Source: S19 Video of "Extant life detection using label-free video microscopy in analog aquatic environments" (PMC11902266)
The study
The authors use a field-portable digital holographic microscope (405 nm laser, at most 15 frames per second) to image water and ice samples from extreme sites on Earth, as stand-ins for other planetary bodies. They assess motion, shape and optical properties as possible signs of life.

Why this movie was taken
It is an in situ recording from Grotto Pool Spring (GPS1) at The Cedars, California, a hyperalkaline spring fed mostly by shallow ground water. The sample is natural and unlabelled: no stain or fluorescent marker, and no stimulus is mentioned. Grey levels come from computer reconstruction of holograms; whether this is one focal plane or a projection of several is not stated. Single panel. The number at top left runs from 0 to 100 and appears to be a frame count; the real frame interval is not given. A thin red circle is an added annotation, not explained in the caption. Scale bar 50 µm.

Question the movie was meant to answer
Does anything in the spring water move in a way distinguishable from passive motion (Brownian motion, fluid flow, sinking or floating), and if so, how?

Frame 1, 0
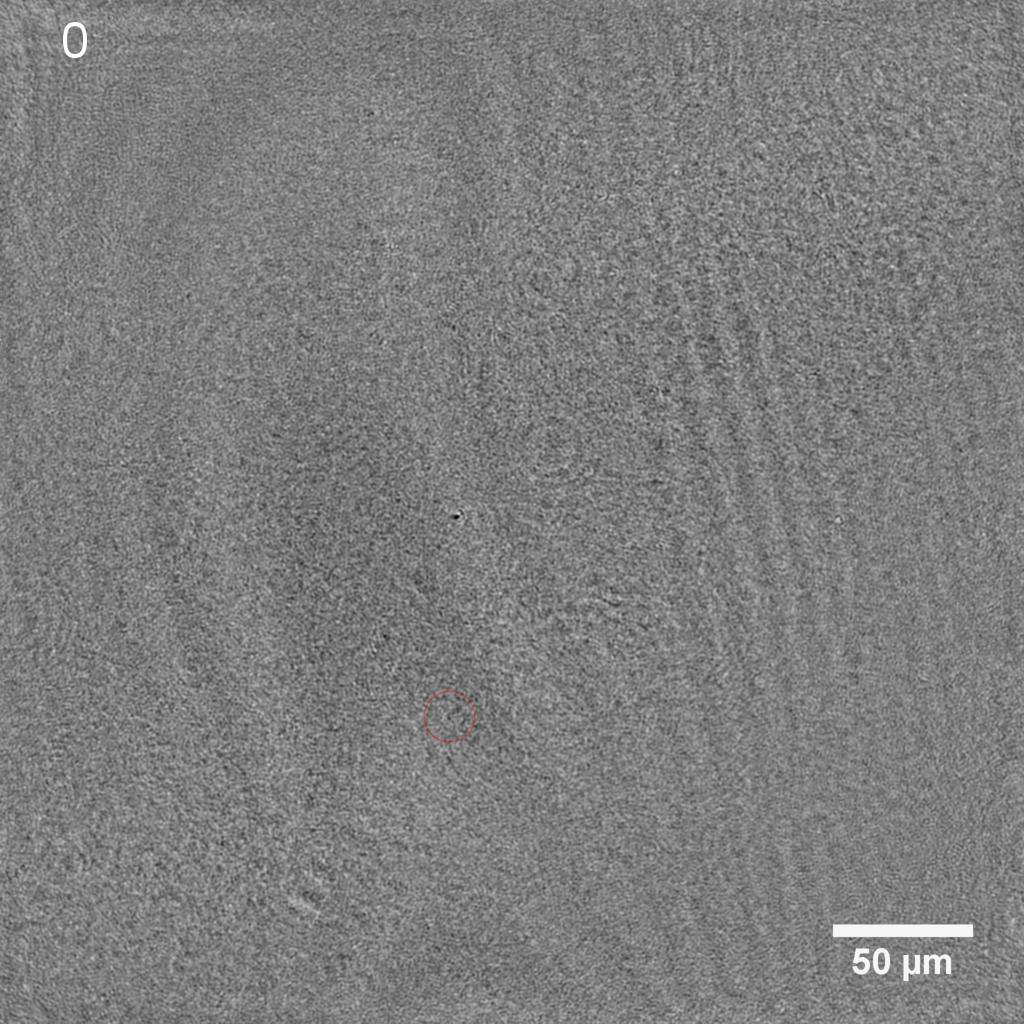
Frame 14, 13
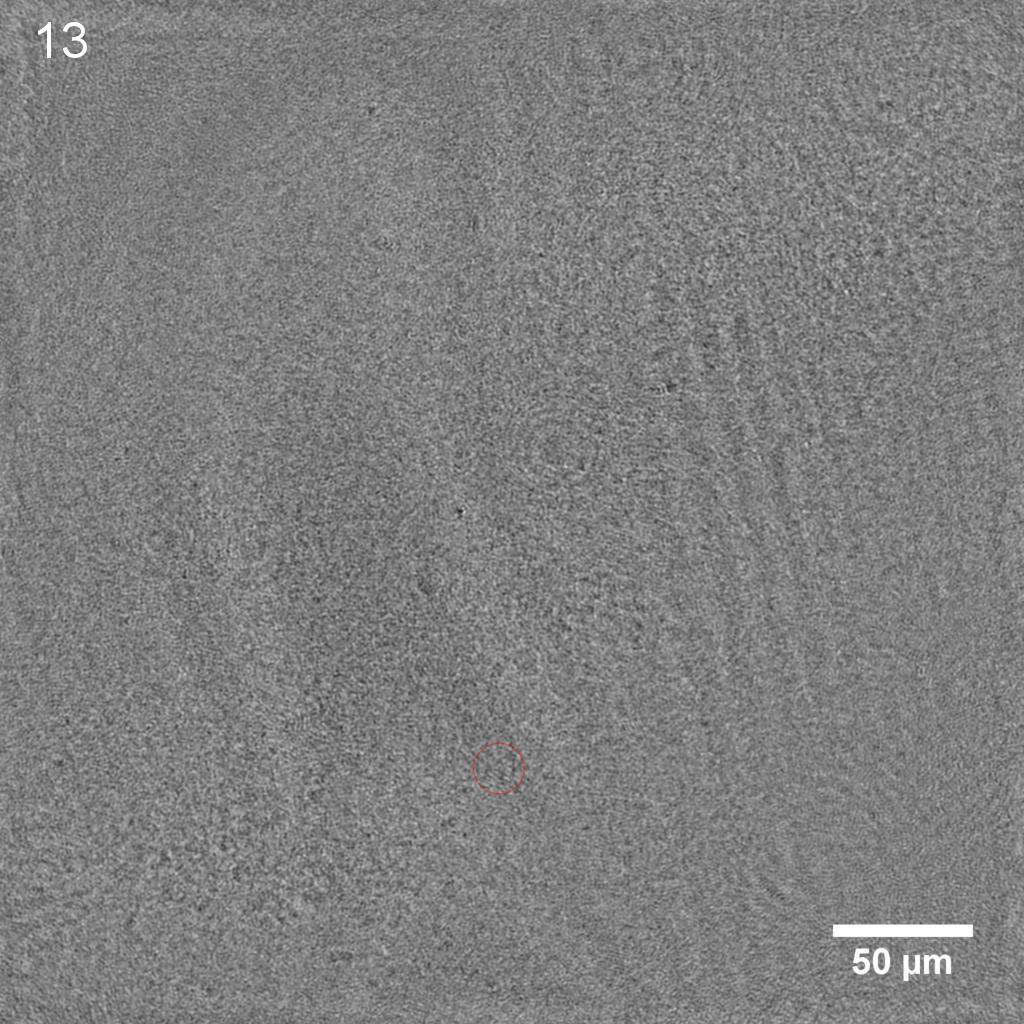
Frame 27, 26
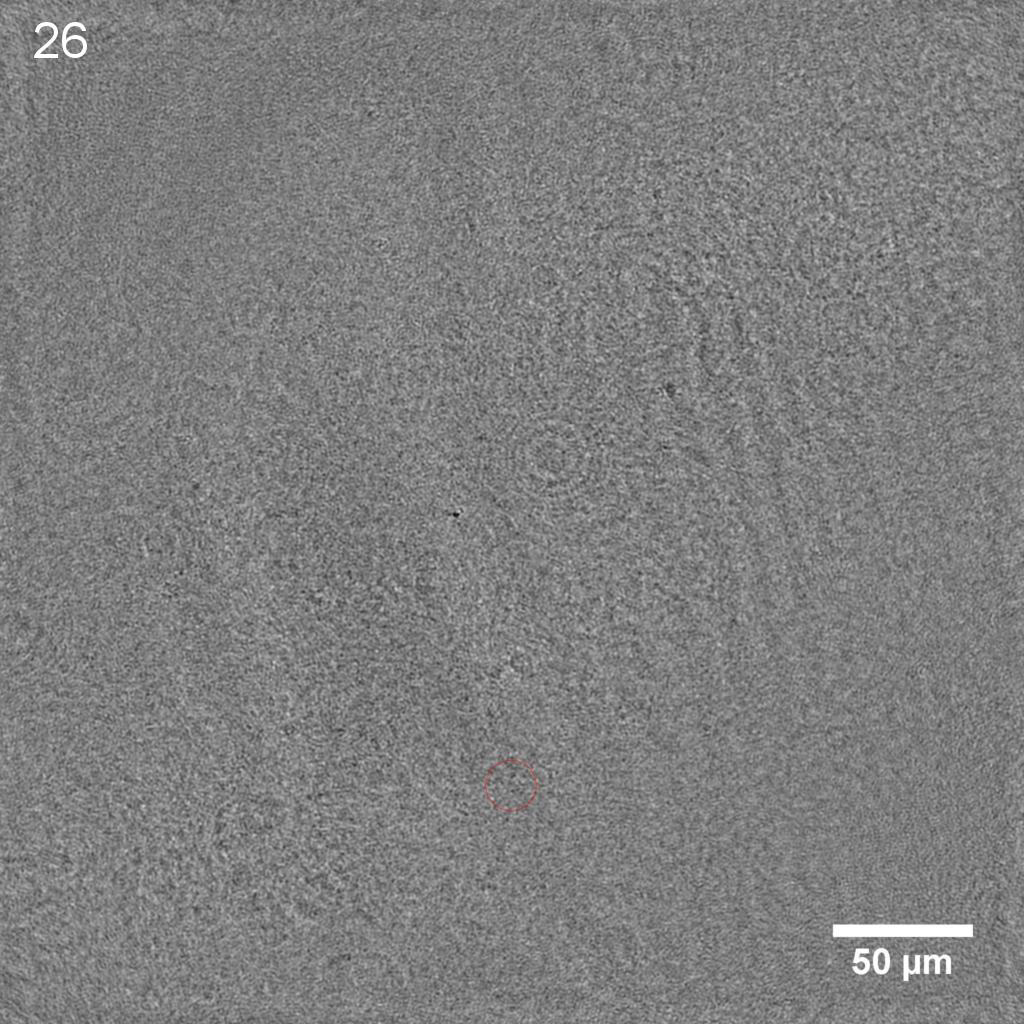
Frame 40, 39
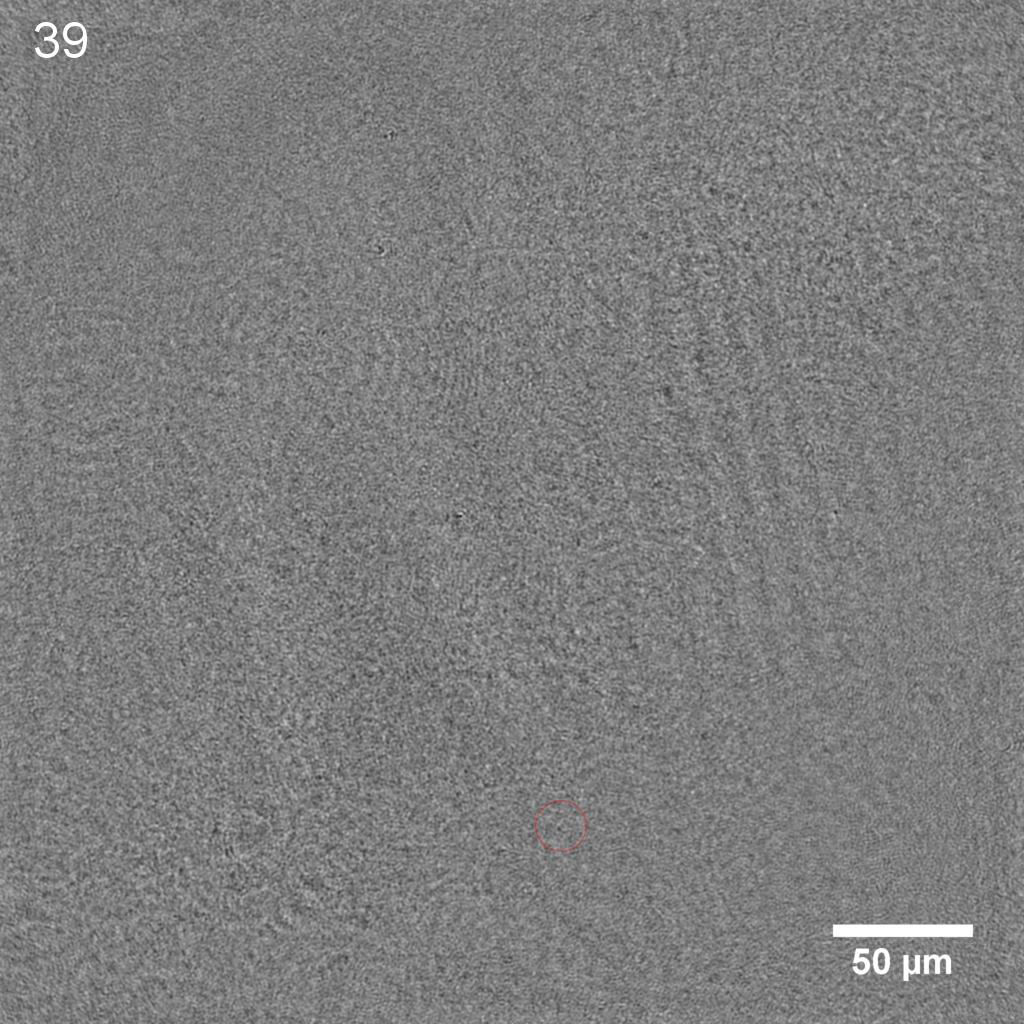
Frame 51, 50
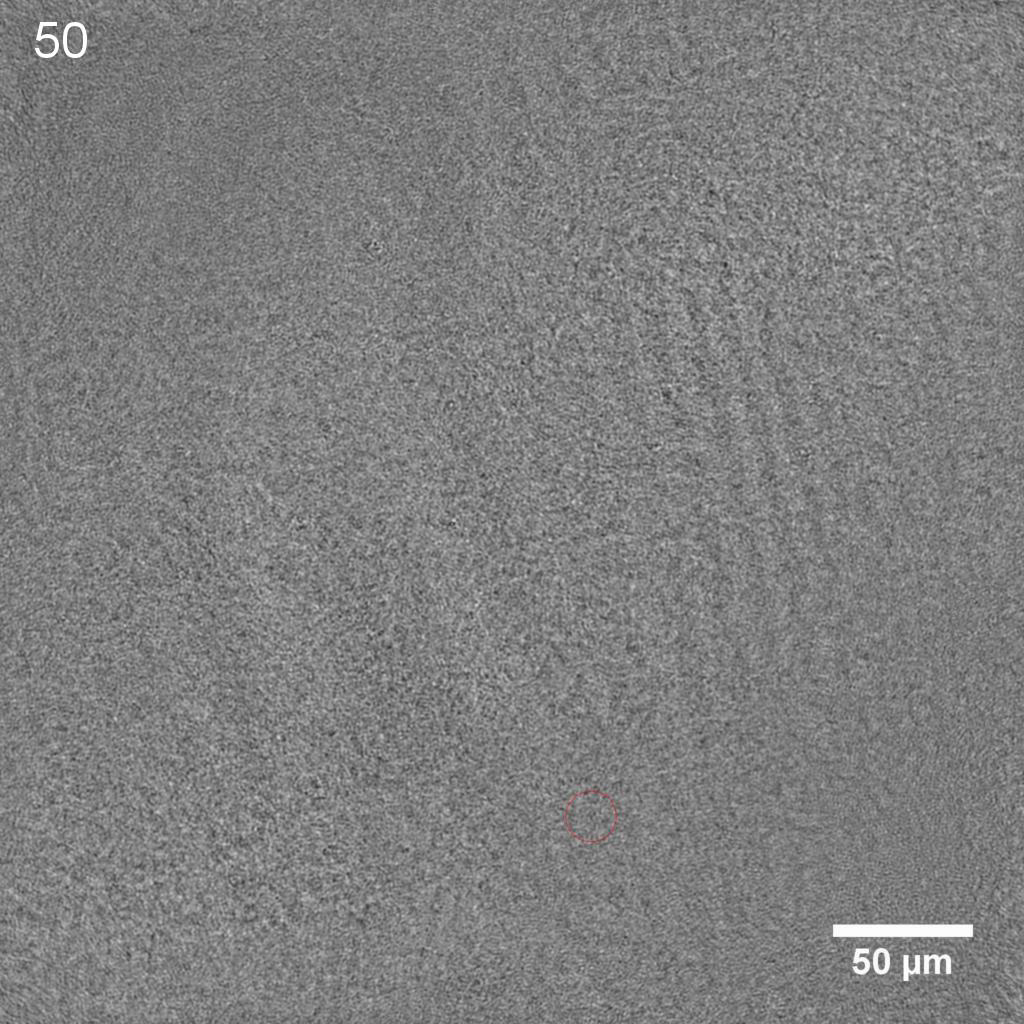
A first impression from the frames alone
One swimmer shows two kinds of turn: a stall with near-reversal, and a bend at unchanged speed. Seen: the notes follow a visible body that runs at about 2 µm per count, nearly stops around counts 16 to 20 and leaves about 150° from its approach. It runs again, bends about 50° near count 32 without measurably slowing, then slows and curves near 40 to 43. The compact central particle stays almost in place throughout this half. Established elsewhere: bacteria with one polar flagellum can alternate reversals, which stop the cell, with flicks, which redirect it while thrust continues. Inference: the order of turns here could be such a run-reverse-flick pattern in a hyperalkaline spring, where driving a flagellar motor is energetically awkward. With only three or four turns, and flat projection, the pattern is a hypothesis.

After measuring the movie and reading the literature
Spring microbe slows, doubles back, then bends
One barely visible microbe from a hyperalkaline spring slowed for several frames while nearly doubling back, and later bent by about 50° without slowing, but its order of turns does not fit a simple alternation of reversals and flicks.

The question was whether one microbe in hyperalkaline spring water makes two kinds of turn, and whether that suggests the run-reverse-flick pattern of bacteria with one polar flagellum. The evidence is one cell and five turns seen in projection. Depth tracks and a population of cells, which the interpretation needs, are not available.

The first danger was the red circle. It moves in straight pieces at almost constant speed, as a hand-keyframed marker would, so its corners are not turns of a cell. I looked for the cell itself. Aligned averages show a dark spot in most intervals up to frame 41 and none after 48. A tracker over frames 9-45 beat all 60 displaced copies and recovered planted spots to about 0.8 µm. The path was the same when centred on a straight line that ignores the circle's corners. A search of the whole region with no prior failed, caught by drifting speckle.

The cell runs at about 2 µm per count. It turns about 50° near frame 11, slows to 0.4, and leaves at about 1 on a heading roughly 160° from its approach (140° from an earlier approach). It turns about 63° while regaining speed, bends about 52° near frame 33, and slows again near 41. Planted cells that reversed instantly never left so slowly (0 of 14), and planted bends with even a one-frame pause were always slower than the real bend (8 of 8). Persistent particles did not make the turn. The observation is confirmed.

The interpretation is weaker. In 3D tracks of a run-reverse-flick swimmer two flicks never occur in a row; here 63° and 52° follow each other with no reversal between. Projection can turn a right angle into any angle and depth motion into a stall; contrast gives no sign of that here but cannot exclude it. In the sister-spring movie all five smaller turns slowed, and in the cryopeg movie two of three near-reversals did not, so the pairing is no rule, though those are marker positions.

The best reading is an ordinary swimmer that nearly reverses once and bends at other times. That it is flagellar is inferred; Serpentinimonas isolates from The Cedars have a polar flagellum. The paper already reports reversals in Cedars cells, plotting two from the other pool; neither its figures for this site nor its reviews describe this cell's turns. What is new is one measured track.

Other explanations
(1) One turning process with a continuous spread of angles (run-tumble or run-pause): for, turns of 28-63° and slowing also at 41-45; E. coli tumbles average 57° in 3D; against, 1 of 5 turns near 160°. About 0.3; five turns cannot separate it from reversal.
(2) Projection of depth motion: a still cell cannot be told from one moving in depth and a right-angle turn can look like 0-180°. Rings of the marked S18 cell grow and shrink, so that cell changes depth. Spot contrast here is not weaker in the slow phase (-2.48 at 18-21, -2.92 at 21-25, against -1.79 to -3.05 in runs), which gives no sign of depth motion, but if the movie is a z-projection this test is blind. About 0.3 as a material contributor.
(3) Annotation artefact: circle is keyframed, but the track survives without its corners. Rejected for 9-45; it stands for turns after about 48.
(4) Flow or Brownian motion: persistent particles did not share the turn. Below 0.05.
(5) Speckle taken for a body: 0 of 60 displaced paths scored as high. Below 0.03.

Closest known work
PMC11902266 (source, opened at passages): nearest for this place; reports reversal events in Cedars cells. Left as new: the turn-by-turn speeds and angles of this 1 GPS1 cell.
PMC8478464 (opened at passages): nearest for the pattern; V. cholerae in 3D has reversals (169±6°) and flicks (88±26°), never two flicks in a row. Same: a near-reversal; different: two small turns in succession, one cell, projection.
PMC4659942 (opened at passages): explains why turn classes cannot be read from 2D projection; P. putida shows reversals, pauses and two run speeds.
PMC8513617 (opened at passages): Serpentinimonas from The Cedars, motile, single polar flagellum, optimum pH 11; no tracks in the passages read.
PMC10373932 (opened at passages): other Cedars isolates motile on plates; no tracks in the passages read.
PMC3457975, PMC4726428 (search abstracts only): alkaliphile motors driven by sodium, potassium or divalent ions.

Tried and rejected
Circle as the track: rejected, piecewise-linear annotation. Free search with no prior: captured by drifting speckle. Local five-frame velocity fit: no better than null. Path search with long background: modest, 2.43 against 2.16±0.12. Tight background with displaced-path nulls and planted spots: worked; one run returned nothing and was repeated smaller. Stall as a tracker effect of instant reversal: rejected. Bend with a hidden one-frame pause: rejected at the planted contrast. Fig 11A as this same track: not supported. Turns after 48: no reliable body.

